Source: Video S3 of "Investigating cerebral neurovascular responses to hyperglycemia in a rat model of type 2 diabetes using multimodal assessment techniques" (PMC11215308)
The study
The authors compare brain blood flow and neural responses in control rats, rats made diabetic with a high-fat diet plus streptozotocin (HFD/STZ), and rats made acutely hyperglycemic by intraperitoneal injection (IPI) of glucose. All are adult male Sprague-Dawley rats.

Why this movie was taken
It is the IPI example in a set of three, one per group. After a craniotomy, the exposed cortex of an isoflurane-anaesthetised rat is imaged by laser speckle contrast imaging (660 nm laser), with no dye or genetic label. 4 M KCl is applied through a hole at the lower right corner of the imaging field to trigger cortical spreading depression, a slowly propagating depolarization of brain tissue. Single panel with a colour bar (0 to above 6 ×10^4, unit not given): blue is low blood perfusion, red is high. Recordings lasted 40 min, analysed at 2 images per second; the movie has no printed clock or scale bar, and whether it spans the whole recording is not stated.

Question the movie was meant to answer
Does cortical blood perfusion change after KCl in an acutely hyperglycemic rat, and if so where, when and how often?

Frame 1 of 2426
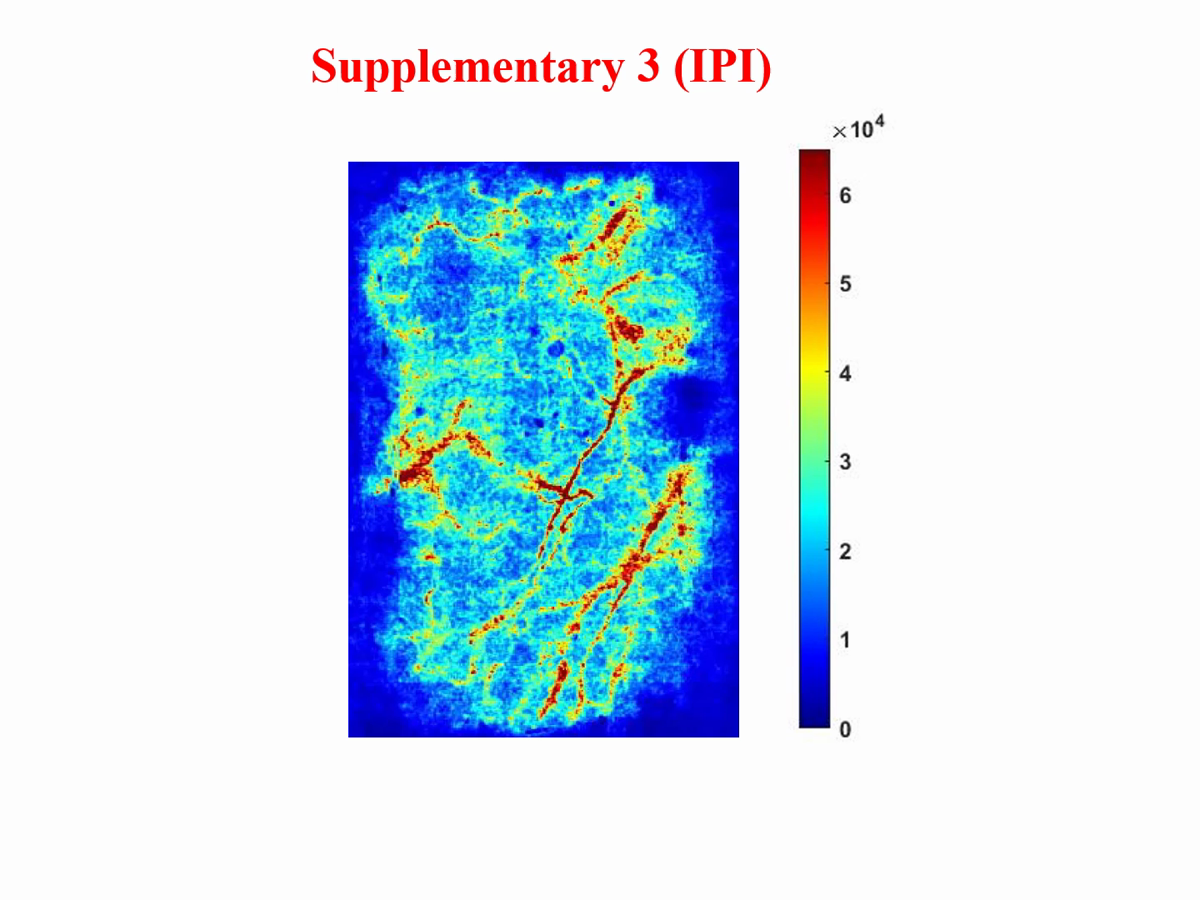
The system is the living cortex of an acutely hyperglycemic, anaesthetised rat, where pial arteries and veins run over the surface and a capillary bed supplies the neurons and astrocytes beneath. Moving red blood cells blur the laser speckle, so the map reports relative flow, mostly in the superficial tissue. Normally, arteriolar smooth muscle, neurons, astrocytes and endothelium match this flow to metabolic demand.

Concentrated KCl at the lower right corner should depolarize cells locally. If enough cells release K⁺ and glutamate, their neighbours depolarize in turn, and in other studies the wave crosses cortex at roughly 3 mm per minute (PMC6856663). Pumping the ions back costs energy, and flow in rats typically surges, sometimes after a brief dip, then falls below baseline for a long period (PMC4979027). High glucose could alter this by supplying fuel for the pumps or by impairing vessel reactivity; it is reported to raise the threshold and lower the frequency of these waves (PMC11505892).

At present the cortex appears to be at rest: most parenchyma lies at about 2–3 ×10⁴, a rounded upper-left core at only about 1.4 ×10⁴, branching surface vessels reach 6 ×10⁴ or more, and no front of altered flow divides the tissue. The low-signal margin is probably bone or the craniotomy edge rather than ischemic cortex. This frame cannot show whether KCl has already been applied, nor separate arteries from veins.

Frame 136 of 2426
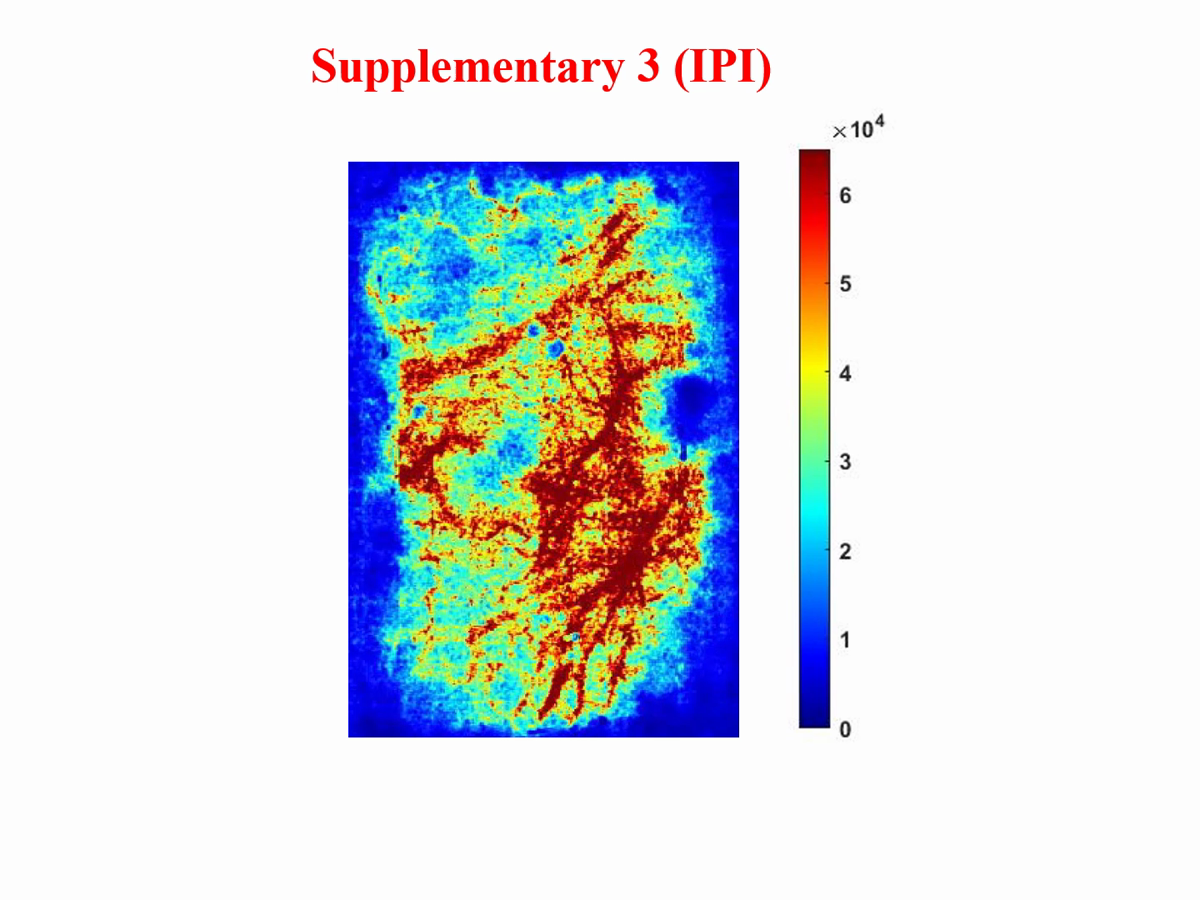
The hyperglycemic cortex is mounting a strong hyperemia, most likely the vascular response to a first spreading depolarization. Flow first rises along the large branching vessel nearest the KCl side, then spreads into the parenchyma between vessels, where much of the right-central cortex now exceeds 5–6 ×10⁴. The upper-left cortex remains near its starting level. This slow, then accelerating, spread away from the KCl side fits a travelling depolarization better than a whole-brain pressure rise. Ion pumping probably raises energy demand, while K⁺, prostanoids and other vasodilators relax arteriolar smooth muscle.

Two vascular changes run ahead of the tissue surge. A previously faint, oblique, vessel-like band across the upper-middle cortex brightens before much of the tissue around it, and the upper-right vessel segment beside its inner end thins at the same time, then recovers as flow reaches it. Dilation conducted along the band, with flow diverted from the segment or a brief constriction there, could explain both. A central-left patch also dips, from about 2.3 to 1.7 ×10⁴, before starting to rise, so local constriction is possible, as is fluid over the surface. Perfusion alone cannot confirm depolarization, but these vessels clearly retain the capacity to dilate.

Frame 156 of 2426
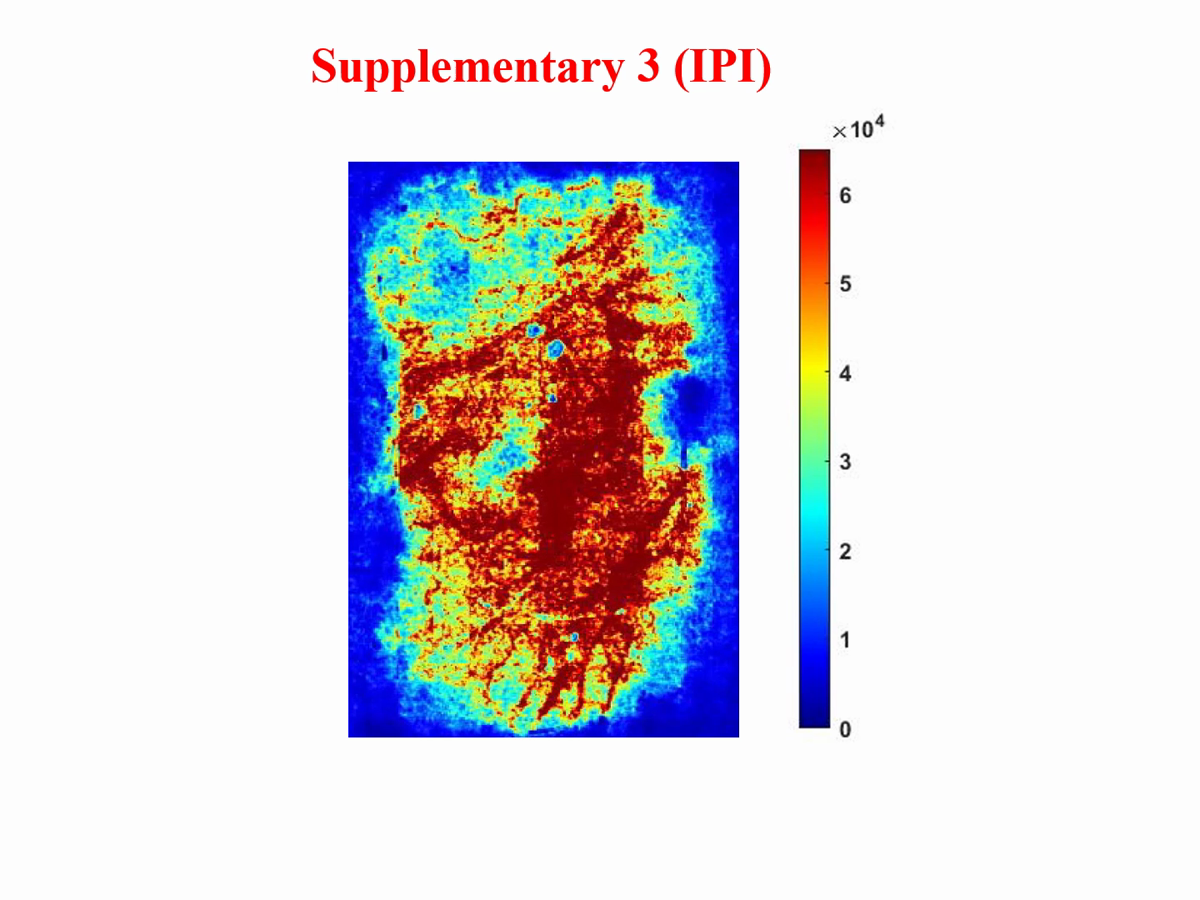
The hyperemia is moving from the surface vessels into the tissue they feed, as expected if penetrating arterioles and the capillary bed are now carrying the extra flow. In the right-central cortex, parenchyma between the branches rises progressively until the vessels can hardly be told from it; both are at the top of the scale, so the true peak is hidden. Ion pumps there are probably working hard to restore gradients, while K⁺ and other vasodilators keep the arterioles relaxed.

High flow also extends toward the left and lower cortex, and the lowest branches of the KCl-side vessel broaden as tissue around them fills. The central-left patch shrinks from its edges and rises by nearly half, to about 3 ×10⁴, favouring delayed recruitment over sustained constriction. Beyond the oblique band, upper-left parenchyma stays mostly near 2–3 ×10⁴, although some small vessels there strengthen. The wave may not have arrived, or a separate arterial territory may feed this tissue.

Only the outer tip of the KCl-side vessel, where flow rose first, slips slightly, possibly the earliest sign of recession.

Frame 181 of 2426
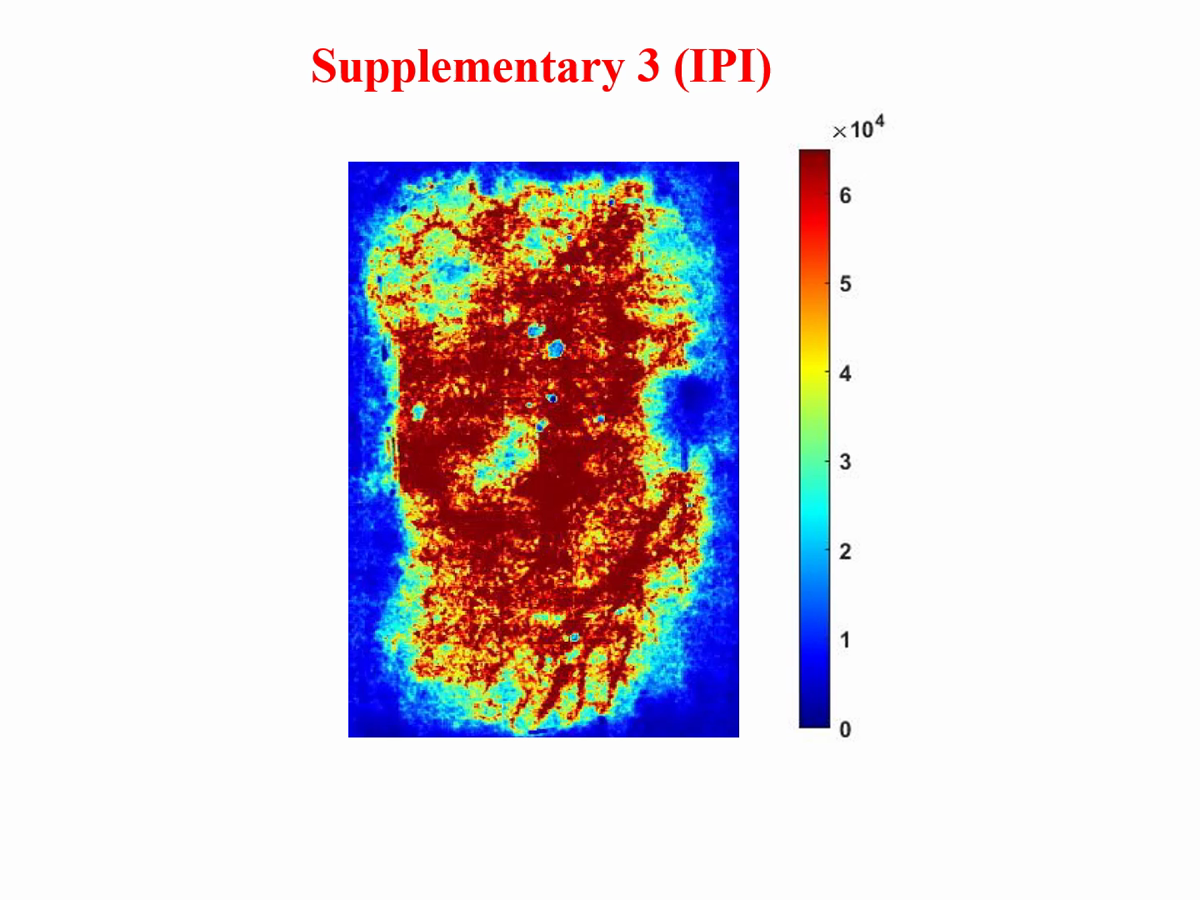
The hyperemia is now behaving as a travelling band: flow keeps recruiting cortex far from the KCl while just beginning to fall nearer to it. Parenchyma beyond the oblique band climbs past 5–6 ×10⁴, starting beside the band and extending toward the upper left, where flow has reached about 4 ×10⁴ around a low core that has itself doubled to nearly 3 ×10⁴. Small vessels at the top strengthen ahead of much of the tissue around them, repeating the vessel-then-parenchyma order. This favours late arrival over a territory cut off from the response.

On the KCl side the recession is still small: tissue at the outer end of the large vessel falls by about 0.5 ×10⁴, and tissue between it and the central vessel eases from near saturation to about 5.4 ×10⁴, while the larger vessels stay high. Arterioles there are probably starting to regain tone as K⁺ is cleared and vasodilators fade; flow remains well above baseline.

The central-left patch reaches about 3.7 ×10⁴, twice its low before the wave but far below the saturated tissue around it, so local constriction, poor supply or something covering the surface remain possible alongside late recruitment.

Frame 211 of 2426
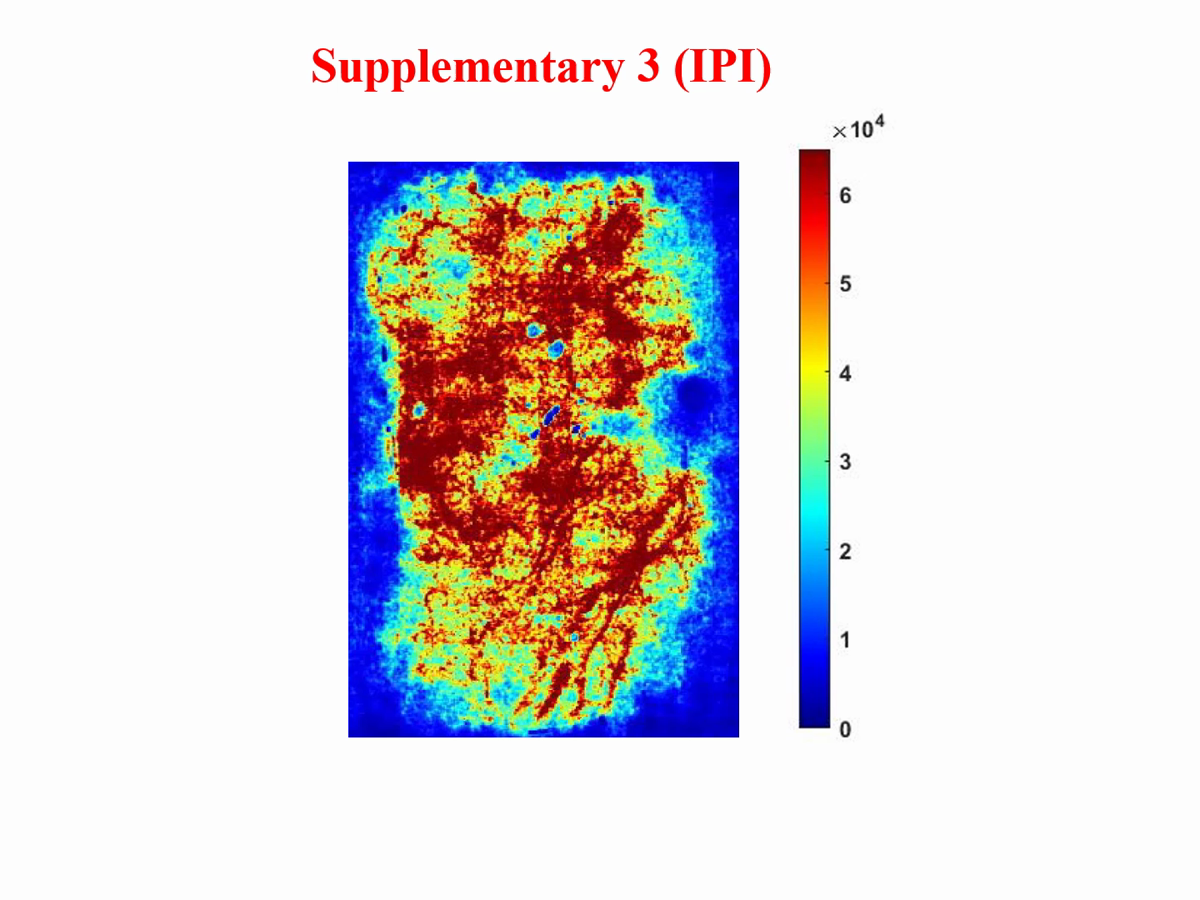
The cortex is now passing from peak hyperemia into recovery, and the fall follows the path of the rise in the cortex nearest the KCl. Parenchyma in the lower cortex drops first, to about 4–5 ×10⁴, along with the right-centre, while the left-central tissue, which filled after the centre, stays saturated. Arterioles and possibly capillary pericytes are probably regaining tone as K⁺ is cleared and pump demand eases. The large branches stay at the top of the scale and stand out again, so tissue flow falls before flow in the main vessels, although saturation may hide a partial drop there.

The upper-left core peaks only now, at about 3 ×10⁴, roughly twice its starting 1.4 ×10⁴ and later than nearly all other tissue, before easing. That supports late arrival: this territory responds strongly in proportion, but from a low resting flow.

A strip of right-central tissue falls quickly to about 2 ×10⁴, suggesting local constriction, but dark spots appearing beside it make surface glare or fluid possible. Widespread undershoot is not yet visible.

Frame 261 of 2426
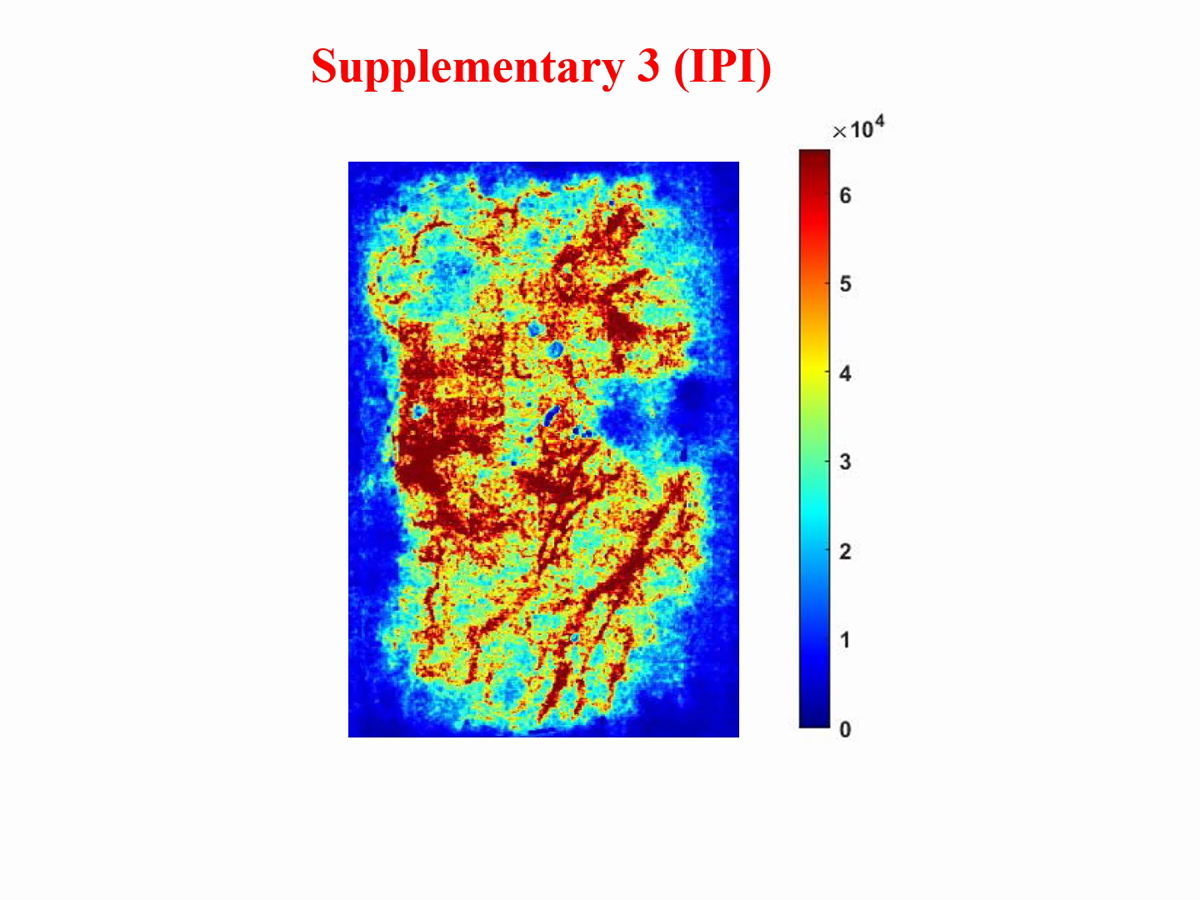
The cortex is continuing to recover from hyperemia, gradually and at different rates in each territory. Upper-cortex parenchyma falls to about 3–4 ×10⁴ although it filled late, while left-central tissue stays largely saturated, so recovery no longer simply retraces the rise. The upper response lasts about as long as that near the KCl; it is the left-central response that is prolonged, perhaps because arterioles there regain tone slowly. Thin vessels at the upper left and lower branches stand out again as the capillary bed between them loses flow, probably because resistance is returning in the smaller arterioles downstream.

Lower parenchyma, at about 4 ×10⁴, is still clearly above its starting level. The upper-left core eases to roughly 2 ×10⁴, also still above its resting 1.4 ×10⁴, so there is no undershoot.

The right-central strip has become a rounded patch near 1 ×10⁴, deepening steadily. It now blots out the upper stretch of the central vessel, yet that vessel's lower stretch stays saturated. Severe local constriction is possible, but loss of one stretch without loss of flow in its continuation makes fluid or blood over the surface more likely.

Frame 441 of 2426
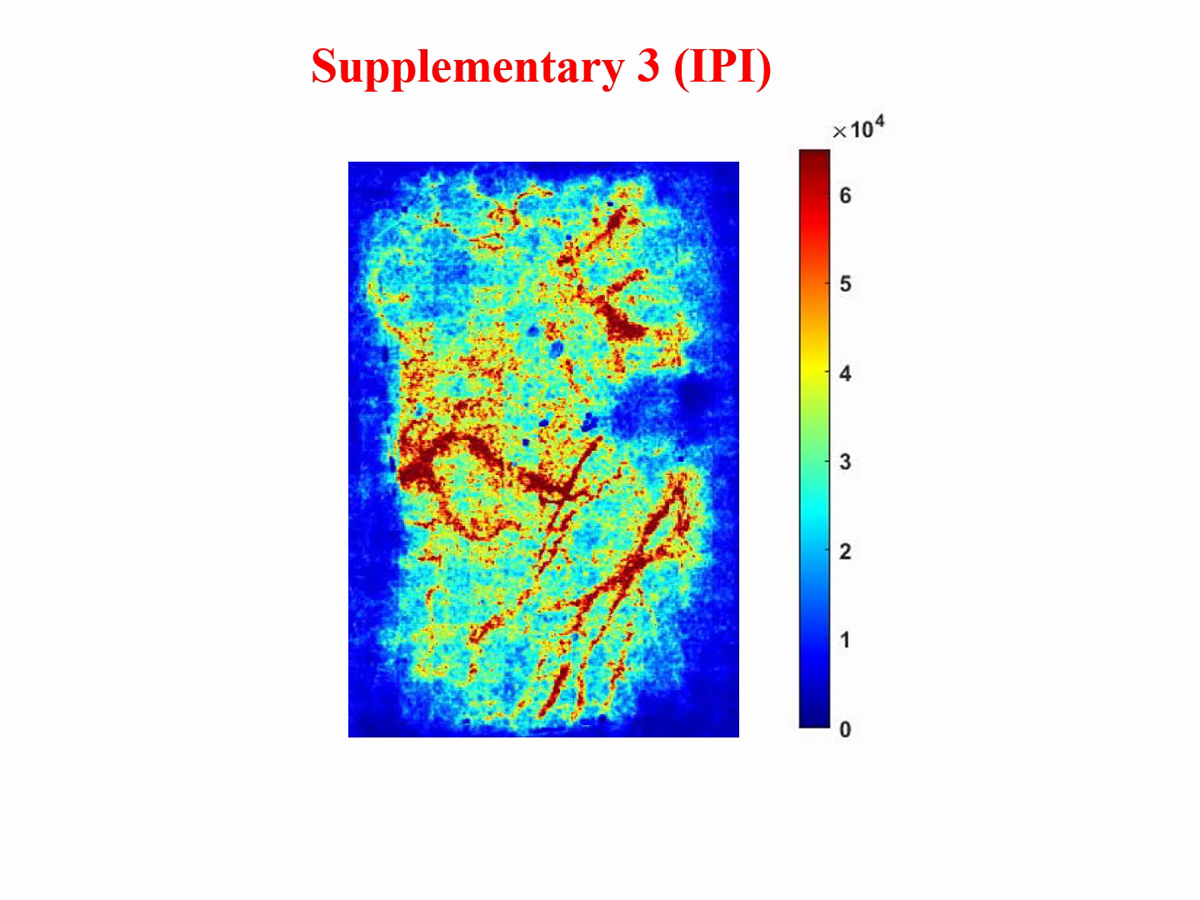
The cortex has recovered most of the way from its first hyperemia, and no second wave interrupts the steady decline. Lower and outer parenchyma settle at about 2–3 ×10⁴, close to the starting level, while the centre remains above it, so ion gradients are probably restored and arterioles are still regaining tone. In other rats a first wave is followed by flow at about 65% of baseline for more than 30 minutes (PMC6856663); here the typical tissue is still about 10–20% above its resting flow, so any such undershoot is absent or masked so far.

Left-central tissue recovers last. As its capillary bed loses the extra flow, an arching vessel emerges from the saturated area; parenchyma between its limbs falls first, while tissue above stays near 4 ×10⁴. The vessel's middle stretch crosses the former central-left patch and now carries about 5 ×10⁴, against 3 ×10⁴ at rest, so it has dilated or been uncovered. Vasodilators may linger there, or its supplying arterioles may regain tone more slowly.

The right-central patch stays near 1 ×10⁴ and broadens to join the low margin, while small dark spots beside it change position. This favours fluid or bubbles over the surface, though local ischemia is not excluded.

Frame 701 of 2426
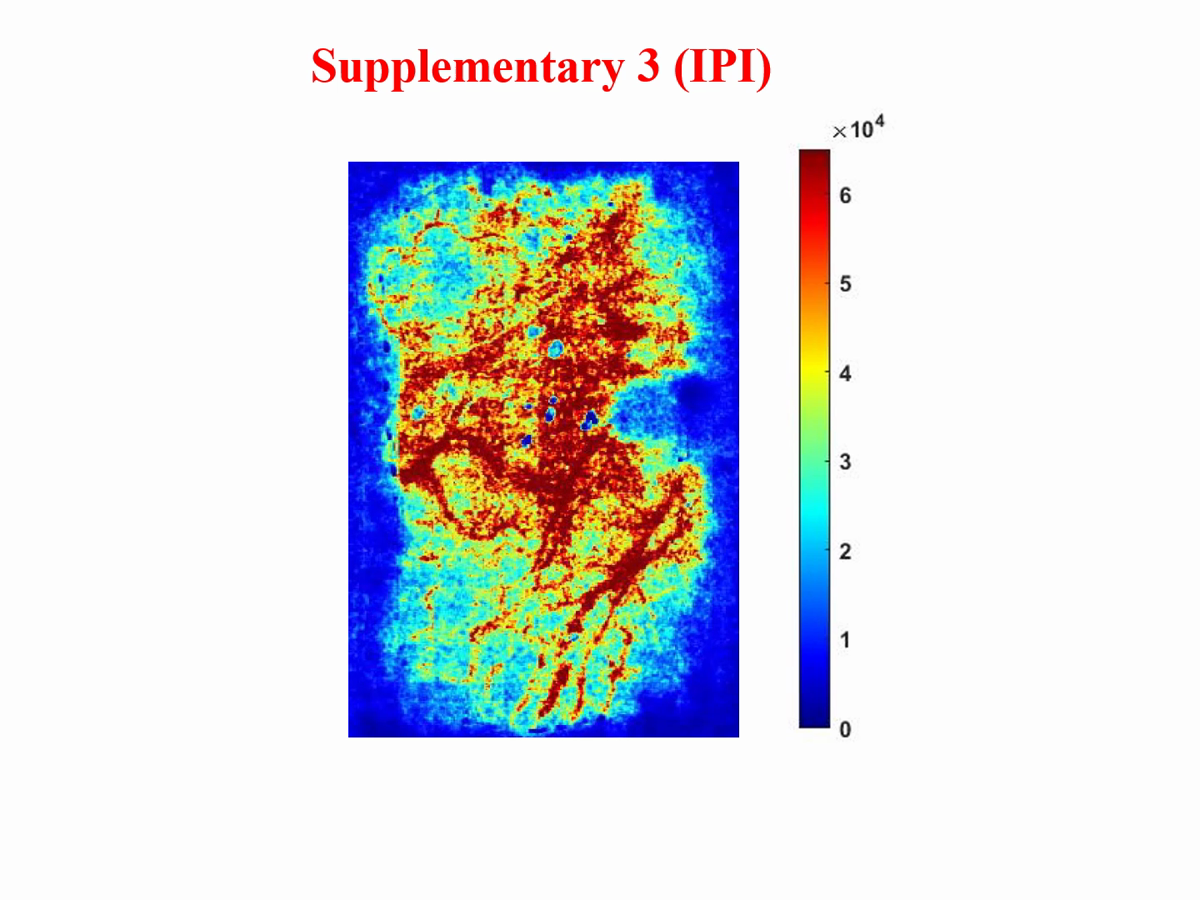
The cortex is mounting a second hyperemia, probably from a new spreading depolarization, so tissue near the KCl has likely recovered its excitability and been triggered again. Recovery first finishes: left-central parenchyma falls to about 3–4 ×10⁴, and surface vessels thin. Flow then rises along the large KCl-side branch and the oblique band while most parenchyma stays at rest, before central and right-central tissue surges past 6 ×10⁴. This repeats the first response's vessel-then-tissue order, suggesting that arterioles remain reactive despite acute hyperglycemia.

The upper-right vessel segment thins again just as the oblique band brightens, as it did before the first surge, so brief constriction or flow diverted into the band is likelier than continuing recovery. The lower-left parenchyma, near 3 ×10⁴, and the upper-left core participate little so far; the wave may be favouring a different route, or flow there may still be due to rise.

The right-central patch brightens to nearly 2 ×10⁴ and contracts as surrounding flow surges. Partial covering by fluid would let that increase show through, but restored flow in constricted tissue remains possible.

